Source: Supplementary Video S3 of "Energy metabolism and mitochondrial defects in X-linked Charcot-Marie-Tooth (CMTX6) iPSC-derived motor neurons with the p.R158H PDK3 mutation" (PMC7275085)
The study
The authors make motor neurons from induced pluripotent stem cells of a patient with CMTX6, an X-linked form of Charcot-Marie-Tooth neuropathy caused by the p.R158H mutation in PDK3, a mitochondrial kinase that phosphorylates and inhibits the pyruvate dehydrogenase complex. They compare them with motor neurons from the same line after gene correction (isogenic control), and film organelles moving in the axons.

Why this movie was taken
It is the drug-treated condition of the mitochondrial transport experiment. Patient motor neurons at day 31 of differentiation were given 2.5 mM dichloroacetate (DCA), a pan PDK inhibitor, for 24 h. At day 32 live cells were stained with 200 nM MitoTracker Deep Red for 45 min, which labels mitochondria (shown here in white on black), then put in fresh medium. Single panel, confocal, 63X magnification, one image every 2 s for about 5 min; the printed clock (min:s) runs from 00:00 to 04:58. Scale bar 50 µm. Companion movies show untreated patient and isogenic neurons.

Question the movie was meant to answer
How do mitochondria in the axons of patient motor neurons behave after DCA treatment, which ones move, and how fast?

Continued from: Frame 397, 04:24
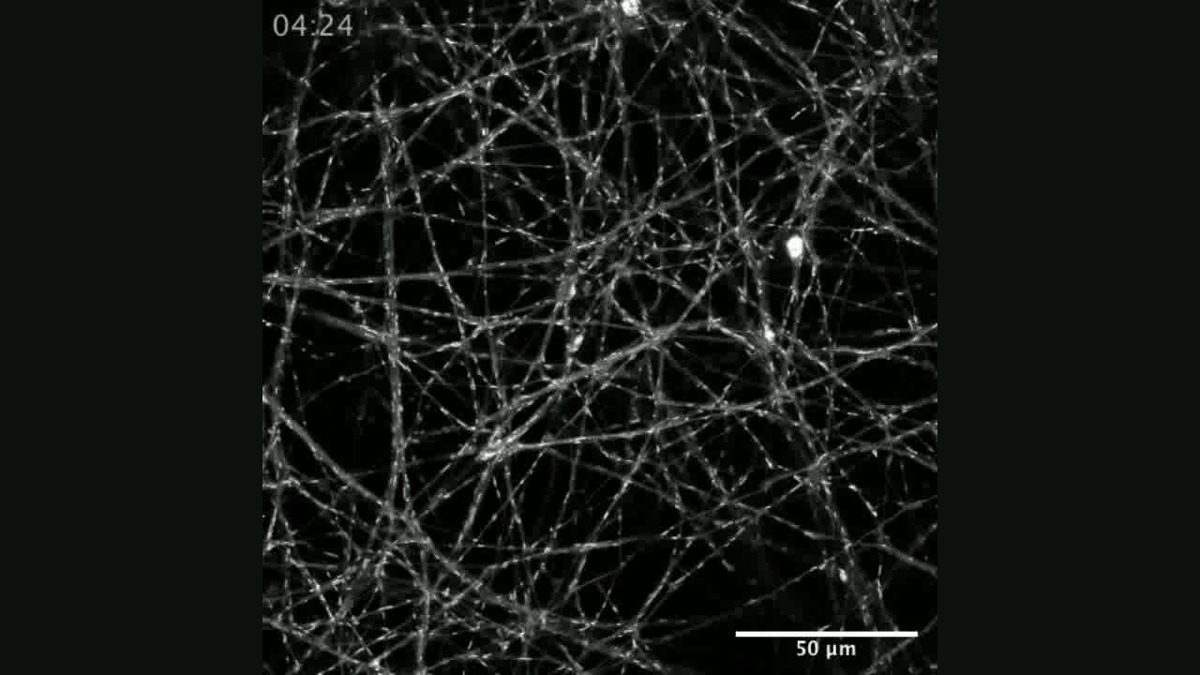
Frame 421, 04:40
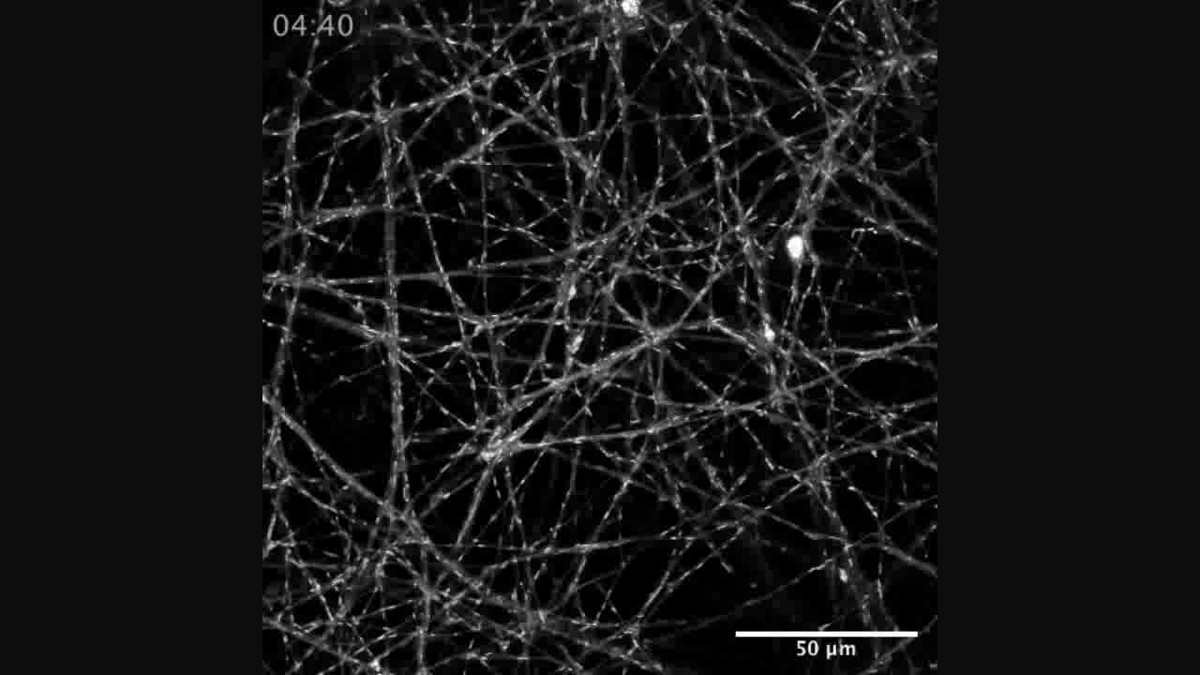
Fast transport continues on separate paths. The mitochondrion from the central mesh runs on for about 4.5 µm in 4 seconds, still near 1 µm/s, until about 04:28. From 04:32 another climbs along the neurites rising out of the mesh, about 6 µm in 8 seconds, near 0.76 µm/s. The isolated oblique rod, the short pair beside the largest bright body and the cluster at the bundle convergence keep their places. Rods in the mesh also change in detail all at once at the end, which is image encoding rather than synchronous movement; the runs are known from several successive images.

Motor fuel is unlikely to be what keeps the residents still. Kinesin takes 8 nm steps at one ATP each, so 1 µm/s costs about 125 ATP per second per motor, probably a tiny share of a mitochondrion's output, and some mitochondria clearly reach that speed. If DCA affects motility, it may act through adaptor or microtubule regulation instead, which this label cannot show.

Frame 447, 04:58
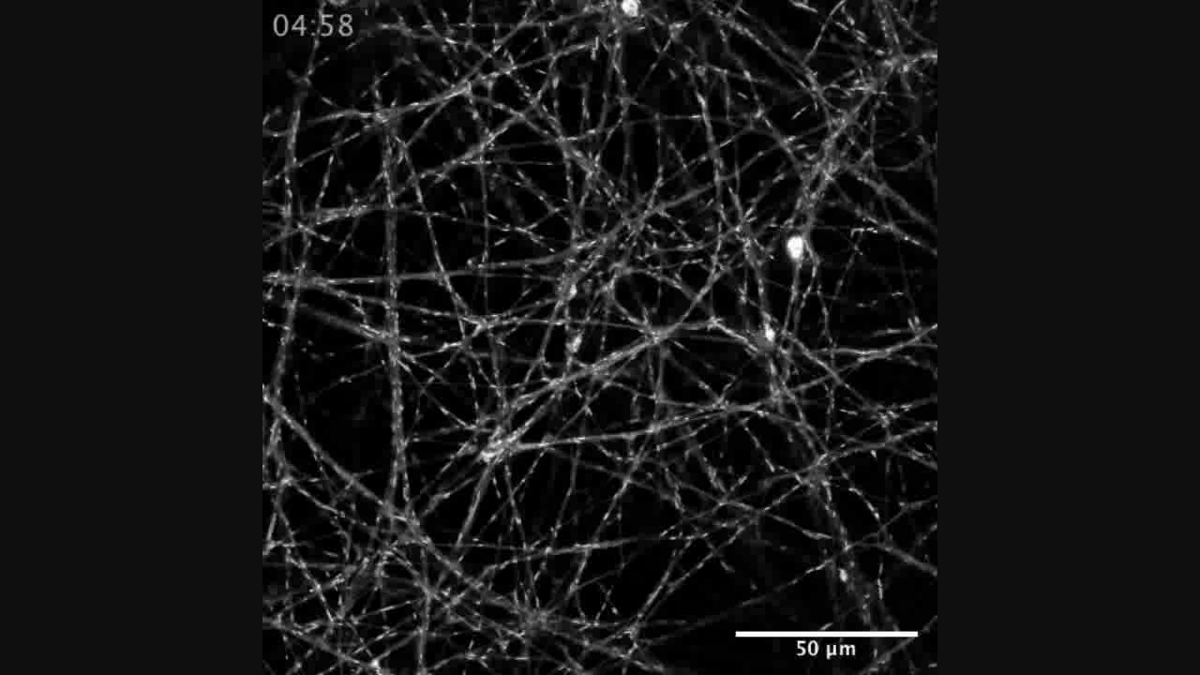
The recording ends with transport still under way. One mitochondrion travels about 11 µm in 12 seconds along a long straight bundle, near 0.9 µm/s, and the one rising out of the central mesh covers another 8 µm at about 0.7 µm/s. At the same time the isolated oblique rod, the short pair beside the largest bright body and the bundle-convergence cluster are all still recognisable in place. Runs near the end are as fast as those at the start, so there is no sign that the motors fail during filming.

If DCA does alter motility, one possible route is acetyl-CoA: ATP-citrate lyase supplies acetyl-CoA for tubulin acetylation and promotes axonal transport (PMC8497606), and reopened PDH could provide more citrate for it. In HSPB1 neuropathy motor neurons, blocking HDAC6 raises tubulin acetylation and improves mitochondrial movement (PMC5220520). Here this remains a guess; rescue has to be judged from motility counts against the untreated patient and isogenic neurons.

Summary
Patient motor neurons stock their neurites with mitochondria that supply ATP and buffer calcium locally. In axons generally, kinesin and dynein move a minority, while the rest pause or are anchored. R158H PDK3 is known to hold pyruvate dehydrogenase phosphorylated and to reduce mitochondrial trafficking in these axons; DCA reverses the metabolic defects in patient cells (PMC8682796), although PDK3 is the isoform least sensitive to it (PMC8395311).

Throughout the film a mobile minority runs through a mainly stationary population. One mitochondrion crosses about 21 µm beneath the long central bundle (00:24 to 01:42). Another covers about 20 µm on a thin oblique neurite (01:50 to 02:45), with a fainter one following. A third travels about 26 µm along a lone neurite (03:16 to 04:08), getting past a resident that stays. Late runs approach 1 µm/s (04:16 to 04:58). An isolated oblique rod, a short pair beside the largest bright body and the convergence cluster persist from start to end; the rod's drift of 1 to 2 µm is largely slow drift of the field. MitoTracker reports neither ATP nor current potential reliably.

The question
The movie answers which mitochondria move and how fast, but not whether DCA rescues them. Traceable runs, several in most intervals and on separate neurites, have a typical speed of 0.3 to 0.4 µm/s, from about 0.2 to 0.6 for most and near 1 µm/s for the fastest. That is similar to or above the average of about 0.2 µm/s reported in other iPSC motor neurons (PMC5220520), but the comparison favours this film because only clear runs faster than 0.2 µm/s were counted. Movers run, pause and restart; one path carries mitochondria both ways at different times. Outward and inward cannot be told, as no cell body is identifiable. After allowing for chance overlap, about 70% of bright mitochondrial sites are still occupied after a minute and about half after five minutes. The moving share at any moment is small, but crowded bundles hide movers.

Counted the same way, runs longer than about 4 µm number roughly 30 to 80 here, 50 to 140 in the untreated patient film and 110 to 190 in the isogenic film, depending on strictness. Sites still occupied at the end are similar: 48%, 50% and 53%. With one field each, different crowding and contrast, and no axon-by-axon counts, this film does not by itself show rescue, nor does it rule rescue out.

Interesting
Travellers get past stationary mitochondria on slender neurites. Residents therefore probably stay by docking or lack of motor engagement, not because the track is blocked. I am confident of the passing in the clearest case, less so of the cause. Syntaphilin loss or Miro manipulation, with sparse labelling, would test it.

Intensely labelled bodies, the largest about 6 µm across, stay in place without growing or gaining a queue; the upper small central body dims by about a fifth and lengthens, mostly in the first two minutes. They could be axonal swellings or remnants of dead cells. Membrane, neurofilament and viability markers, with counts before and after DCA, would separate these.

A mitochondrial cluster persists where long bundles converge, yet a mitochondrion runs off from beside it at about 01:42. It could mark a branch point with high energy demand, or simply overlapping neurites. I am confident that it persists, but its meaning is a guess. Microtubule imaging and a local ATP sensor could decide.

